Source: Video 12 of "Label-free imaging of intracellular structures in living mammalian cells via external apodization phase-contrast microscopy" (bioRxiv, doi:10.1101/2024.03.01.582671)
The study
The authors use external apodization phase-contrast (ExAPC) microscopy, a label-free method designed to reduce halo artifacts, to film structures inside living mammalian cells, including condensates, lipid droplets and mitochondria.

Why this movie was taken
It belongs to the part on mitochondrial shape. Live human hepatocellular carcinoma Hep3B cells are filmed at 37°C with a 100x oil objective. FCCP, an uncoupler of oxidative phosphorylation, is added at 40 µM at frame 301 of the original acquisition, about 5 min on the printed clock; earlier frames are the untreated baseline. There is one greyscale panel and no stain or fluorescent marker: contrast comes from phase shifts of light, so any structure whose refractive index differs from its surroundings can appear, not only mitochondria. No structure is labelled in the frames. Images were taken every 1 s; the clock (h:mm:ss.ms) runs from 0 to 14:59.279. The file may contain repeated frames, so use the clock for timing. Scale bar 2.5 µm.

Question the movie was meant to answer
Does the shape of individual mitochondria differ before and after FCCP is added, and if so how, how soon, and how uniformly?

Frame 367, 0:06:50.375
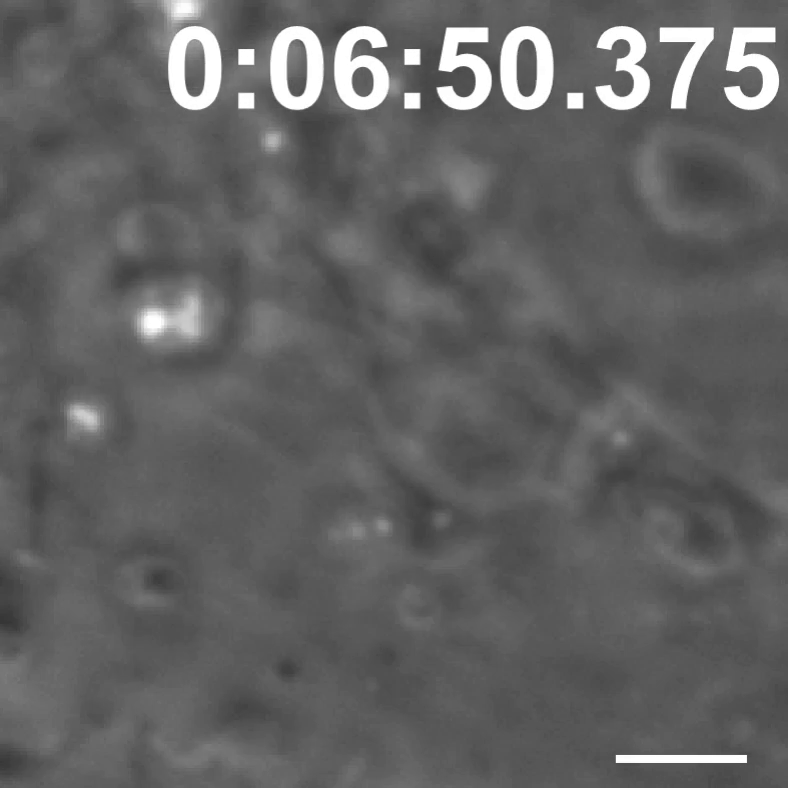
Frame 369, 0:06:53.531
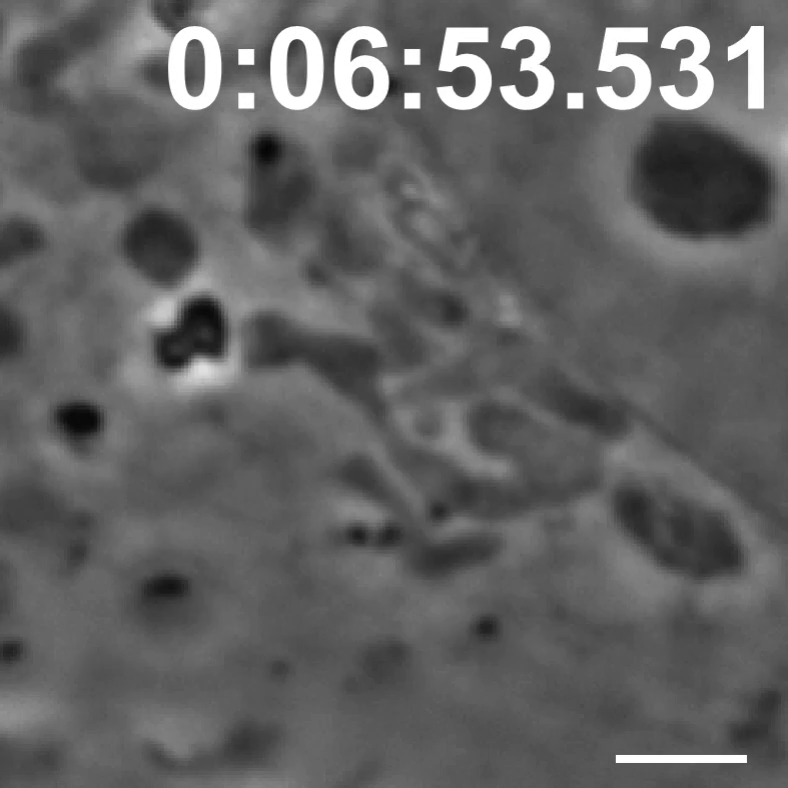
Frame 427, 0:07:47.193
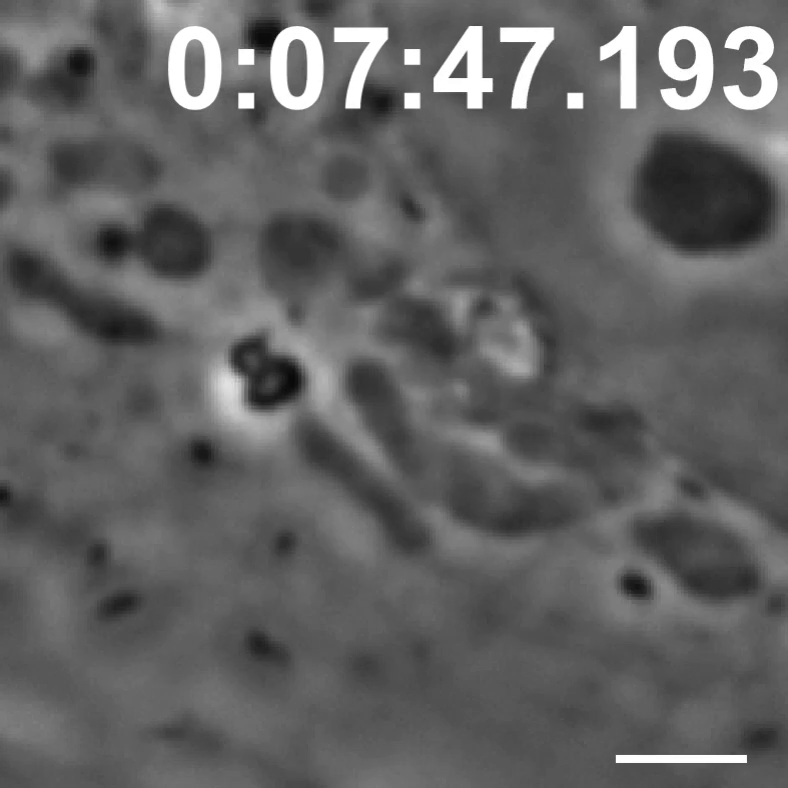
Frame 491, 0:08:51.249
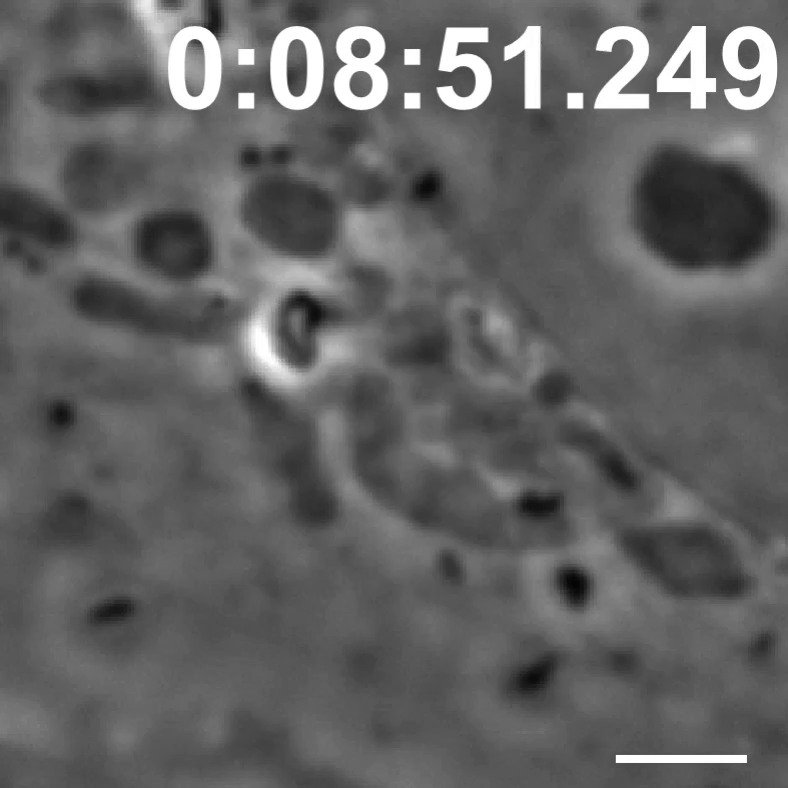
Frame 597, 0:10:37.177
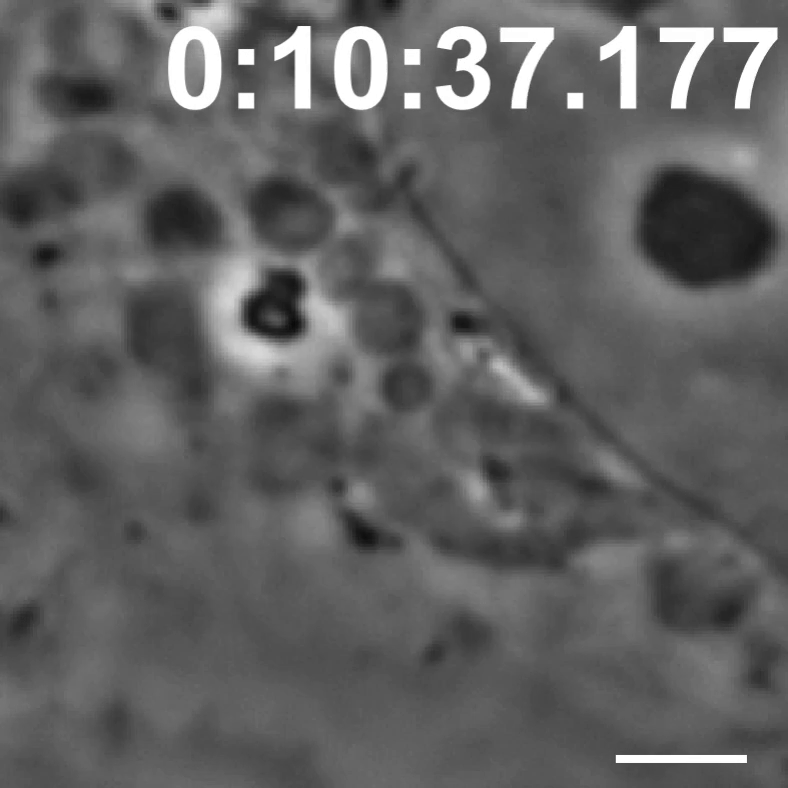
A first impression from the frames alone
Two separate tubules collapse almost together after a lag, as if crossing a threshold. Seen: the long tubule is still a slender rod at 8:51 and a broad oval at 9:15. The notes place the ballooning of the separate rod at 8:59-9:09. Both had stayed tubular for about 3-3.5 min in FCCP, then changed within roughly 25 s. FCCP is expected to collapse the voltage much faster than this lag. Inference: rounding may be triggered when a shared downstream quantity (ATP, calcium, pH, loss of an attachment) crosses a threshold, rather than tracking voltage. The compact mitochondrion rounded about 1.5 min earlier, so the threshold might depend on geometry.

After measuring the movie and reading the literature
Two mitochondria round up; shared trigger not supported
Minutes after an energy-uncoupling drug is added, one rod-shaped mitochondrion becomes oval within about 20 seconds while its neighbour balloons from one end over about a minute and a half, and a moving bright granule hides parts of both at the key times, so the two changes cannot be called simultaneous.

Two tests this claim needs could not be run: clustering of onset times over many isolated mitochondria, and voltage, ATP or calcium in the same cell. The threshold idea is therefore untested, and what can be measured speaks against it.

The first reader saw two tubules collapse almost together about 3.5 min into FCCP. Of six mitochondria I could follow, one (A) goes from rod to oval between frames 491 and 515. Its fitted minor axis is 0.81-0.91 um until 9:03 and 1.3-1.7 um later, with a bent or C-shaped stage. Nucleolus sharpness is constant, no splice occurs there, and the oval persists. Its speed is only bounded: a length-independent width of the left end rises modestly, mostly at 9:13-9:15, and its right half is under a bright halo from 8:57 to 9:13.

Rod B does not collapse with it. Its head pales from about 8:33-8:49, a bulb is clear at 9:01-9:13 with a thin tail, and a rounded body appears at about 10:11-10:33.

The apparent match is partly optical. A granule pair moves about 1.9 um over A and back, uncovering B's head and covering A. The same halo makes part of C look reduced at frames 385-401, whole again at 405. C is also oval before and round after that encounter, so a mechanical effect of the granule stays open: three of three neighbours change.

With five mitochondria changing at random over 8-9 min, some pair falls within 25 s about two times in three (assumed uniform model). M2 stays elongated past 13 min and the loop N broadens gradually. Against my reading, D rounds at about 8:21-8:37, close to B's onset, although it had been round before, and A's onset is late. In the one U-2 OS movie opened, some tubules are ballooned in the first post-FCCP frame and others stay tubular.

The source paper reports string-to-globular change and variation between mitochondria and outlines this field at 6:00 and 10:00, untimed. The nearest work shows both forms after CCCP, with voltage lost within seconds.

Commitment: separate ordinary rounding, about 75%; granule mechanics 12%; shared threshold 7%; focus or masking alone 6%. What remains is one late, quick conversion in one mitochondrion of one cell.

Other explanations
1. Shared downstream threshold (ATP, Ca2+, pH, attachment), about 7%. For: late onset; A, B and perhaps D within about 1 min. Against: B starts 15-30 s before A and finishes about 1 min later; M2 never rounds, N broadens gradually; chance is adequate. Untested: no readout.
2. Local mechanical influence of the moving granule pair, about 12%. For: its halo reaches A at 497-513, it adjoins B, and it also abuts C at about 359-401, C going from oval (351-365) to round (405-409) across that contact (aspect about 1.4 to 1.1): 3 of 3 neighbours change. Against: halo overlap is not contact, the same overlap masks shape, C was compact beforehand, and in Video 13 ballooning occurs with no such granule seen.
3. Focus, projection or masking alone, about 6%. For: the granule flips to a bright ring at 491-501, and the left-end width rises only modestly. Against: nucleolus sharpness flat; the oval persists more than 30 s after the halo leaves.
4. Geometry-dependent threshold: weak. C was already compact at the first post-FCCP frame (aspect about 1.4 at 303, 1.3 at 319, 1.1 at 403; noisy track), so its earlier rounding is not a comparable tube-to-sphere event.

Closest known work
Nearest, opened: PMC5762872. CCCP turns tubules into indented spheroids without fission or fusion; potential falls within seconds; most changes start within tens of seconds and finish in minutes; bending into rings, and end-balloons with shortening tail. Same: both forms, and voltage loss before shape. Differs: FCCP 40 uM, Hep3B, label-free, later onset. Left as new: at most one late, quick rod-to-oval change (1 of 6).
PMC5346411 (opened): a membrane-potential 'tipping point' (34% TMRE) for network fusion/fission balance; not rapid rounding.
PMC13192729 (opened): label-free dark-field; pore opening after ferutinin in discrete groups at different times; FCCP gives no scattering change. Similar idea of subpopulation thresholds, different trigger.
PMC12550048 (abstract only): actin polymerises around damaged mitochondria within 2 min; a possible local delay.
PMC2680654 (abstract only): review of mitochondrial heterogeneity.

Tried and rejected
Segmentation of A failed at 455-475 and merged with neighbours in some frames; tracking of M2 was unreliable, so it was judged by eye. My own first reading that A widens abruptly at 9:07 was weakened by the length-independent width test. My first reading that C shows no change across granule contact was also wrong: it goes from oval to round. Global focus change rejected on the nucleolus. Intensity and sharpness steps occur at 301-303 and about 353-369, none at 491-515. Searches for synchrony or lag of single mitochondria found no direct precedent for paired collapse. Clustering could not be tested statistically.

